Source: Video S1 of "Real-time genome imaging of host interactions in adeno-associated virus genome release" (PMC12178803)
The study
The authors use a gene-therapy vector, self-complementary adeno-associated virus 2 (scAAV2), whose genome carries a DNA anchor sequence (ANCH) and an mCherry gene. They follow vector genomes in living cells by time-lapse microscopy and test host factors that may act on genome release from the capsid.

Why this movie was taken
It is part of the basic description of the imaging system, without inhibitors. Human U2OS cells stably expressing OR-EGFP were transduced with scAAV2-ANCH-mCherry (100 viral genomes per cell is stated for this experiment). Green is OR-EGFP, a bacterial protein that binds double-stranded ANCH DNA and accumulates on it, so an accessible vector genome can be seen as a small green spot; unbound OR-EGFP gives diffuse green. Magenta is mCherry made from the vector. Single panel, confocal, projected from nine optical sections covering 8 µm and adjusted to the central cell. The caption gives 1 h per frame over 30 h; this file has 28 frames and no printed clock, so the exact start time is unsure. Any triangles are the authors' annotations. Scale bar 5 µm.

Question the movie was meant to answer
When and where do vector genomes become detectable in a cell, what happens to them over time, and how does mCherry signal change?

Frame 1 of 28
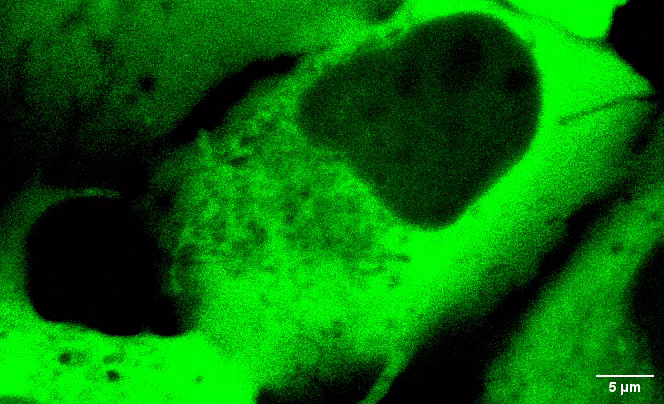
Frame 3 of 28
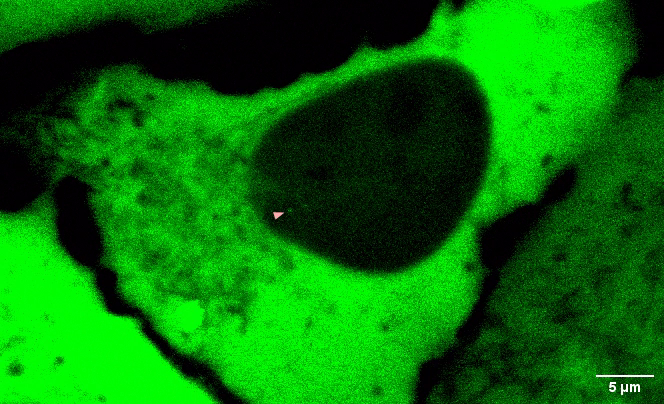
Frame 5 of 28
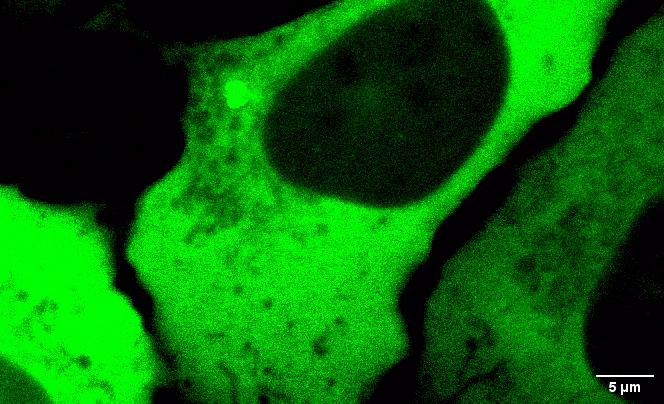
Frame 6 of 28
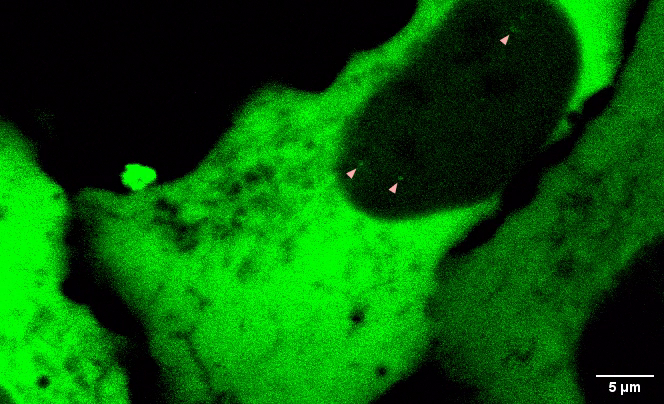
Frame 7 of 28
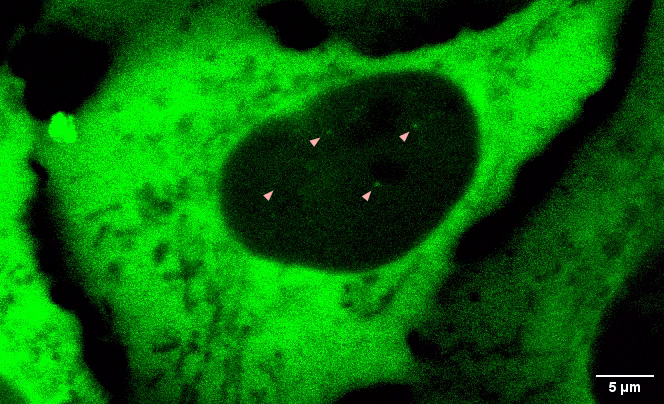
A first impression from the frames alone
The diffuse nuclear OR-EGFP pool seems to shrink before genome spots become scarce. Seen: in the close-ups the nucleoplasm has a visible dim OR-EGFP background in frames 1-7, is darker by about frames 11-14 and is nearly black by frames 17-19. Marked spots peak at seven in frames 10-11 and fall to one or two from frame 21. The notes weigh focus, chromatin and degradation, but not a falling supply of nuclear reporter. Established: OR-EGFP must be inside the nucleus to mark a genome, and it is largely excluded from this nucleus. Inference: free nuclear reporter may become limiting through photobleaching, dilution as the nucleus grows, net export or binding to genomes. Nuclear reporter might be trapped at the previous mitosis and then decline through interphase, which would make genome detection depend on cell-cycle age. The late loss of spots could then reflect the sensor rather than the vector. The cytoplasm is partly saturated, so the nuclear-to-cytoplasmic ratio cannot be judged by eye.

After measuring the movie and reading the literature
Nuclear sensor glow fades; visible spots keep brightness
In the one cell followed, the faint nuclear glow of the DNA sensor fades over about a day, but the viral-genome spots that can still be seen do not get dimmer, so the movie does not support a sensor shortage as the reason most spots disappear, though it cannot rule it out.

A vector genome in this assay is visible only if enough OR-EGFP inside the nucleus gathers on it. The first reader saw the nuclear haze of free OR-EGFP fade and asked whether late spot loss reflects a failing sensor. The tests that would settle it, late DNA FISH and uninfected bleaching controls, cannot be run here.

Seen, in one cell: the nucleoplasm falls from 39 to 26 in three frames, to about 13 by frames 12-15 and 5-8 at the end, except frame 23. Nucleolar contrast and noise fall too, so it is not only blur or a shifted black level. Its size is uncertain, 1.8- to 4.4-fold, because black is clipped. Figure S1A shows the same darkening uncommented. The nuclear-to-cytoplasmic ratio falls at every offset tested.

Spots rise to eight at frame 11, hold at 4-6 through frame 20, then drop mostly to 0-2; inverted images give none. Pool and count run opposite at first, are unrelated in frames 12-20, and fall together over frames 11-27. There even frame-to-frame changes correlate (0.68), which favours the first reader or a shared focus effect.

The main evidence the other way is brightness. Across 89 detections the flux does not follow the pool (rho -0.07), and the brightest is in frame 21. But spots that fell below threshold are not sampled, and tracking spots up to their loss was inconclusive: 3 of 6 ended dimmer, with poor links after frame 20. In Video S2, one cell, the nucleus fades by a quarter while spots accumulate; its pool may simply never become limiting. Figure S2D, three cells, shows nuclear EGFP almost unchanged from 8 to 20 h, so this cell is not typical of that panel.

Inferred: growth of the nuclear section by a third, plus modest bleaching, explains most of the fading through frame 20 if the larger offset holds, but not without it. Trapping at the previous mitosis is plausible and untested.

The authors call this a class III cell and support degradation with population PCR. The nearest paper opened, an HPV preprint, already proposes that low nuclear ParB-GFP leaves genomes below threshold until envelope breakdown. What is left as new is a pool curve beside spot counts in one AAV cell. The fading stands; sensor shortage as the cause of spot loss is not supported, but not excluded.

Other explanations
1. Reporter becomes limiting and hides intact genomes: about 0.15 as main cause. For: late co-decline; cooperative loading allows all-or-none loss; an HPV preprint infers hidden genomes seen after ParB-GFP influx. Against: visible spots do not dim (1 of 1 cell), spots accumulate while the pool falls fastest, Video S2 (1 of 1 cell), Figure S2D spots as bright at 20 h as at 8 h (3 of 3 cells).
2. Pure display or offset artefact for the fading: about 0.1. For: zero clipping. Against: nucleolar contrast and noise variance also fall.
3. Uniform bleaching or dimming alone: about 0.1. For: cytoplasm drops about 11% late; in Video S2 the two compartments fall together. Against: nucleus/cytoplasm falls at every offset tested here. Selective bleaching of a slowly exchanging nuclear pool is untested.
4. Pool trapped at the previous mitosis, then diluted or exported: about 0.3 as a contributor. For: frame 1 is 27 frames before rounding in frame 28, and the fastest fall is in frames 1-3. Against: no preceding mitosis shown; saturated cytoplasm early.
5. Titration onto genomes: below 0.03; the pool does not rebound when spots vanish.
6. Focus for the spot loss: about 0.07. For: the displayed image looks like one section, so off-plane spots may be missed; Figure 3D labels a focus at division, frame 28 here gives none. Against: Figure 3C, counted in every slice (Methods), has a cell with a plateau of about 6 and a drop to 1 by about 23 h that matches this cell's timing; its identity with this cell is my inference.

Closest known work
Nearest: PMC11956994 (HPV18-ANCH, bioRxiv 2025; opened). Same: ParB-GFP lacks a localisation signal, is near the pore exclusion limit, low in the nucleus; more spots appear at envelope breakdown, surmised to be genomes below threshold before ParB-GFP influx. Differs: mitotic influx, not an interphase decline; HPV in keratinocytes. Left as new: a frame-by-frame nuclear pool curve beside spot counts and spot flux in one AAV-transduced cell.
PMC6146708 (HCMV ANCHOR, 2018; opened at passages): OR-GFP without localisation signal, spots over diffuse background; OR-GFP there is virus-made and rises.
PMC12178803 (source, opened): Figures S1A, S2D, S2I, S2J as above.
PMC2254608 (GFP-lac repressor versus FISH; listing only): not opened.

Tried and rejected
Arrow-based spot photometry: possible arrow contamination, redone with an arrow exclusion (then 23). Neighbour nuclei as bleaching control: clipped near zero from the start. Mitotic frame 28 as a test for hidden genomes: no spots, but noise is higher and one plane is shown, so uninformative. Tracking single spots to see whether they dim before loss: inconclusive, 3 of 6. Videos S5-S7 (mmc6-8): cannot test. Video S2 frames 1, 3, 19 failed segmentation; correlations redone on 35 frames. Searches for an interphase decline of a nuclear sensor pool found none.

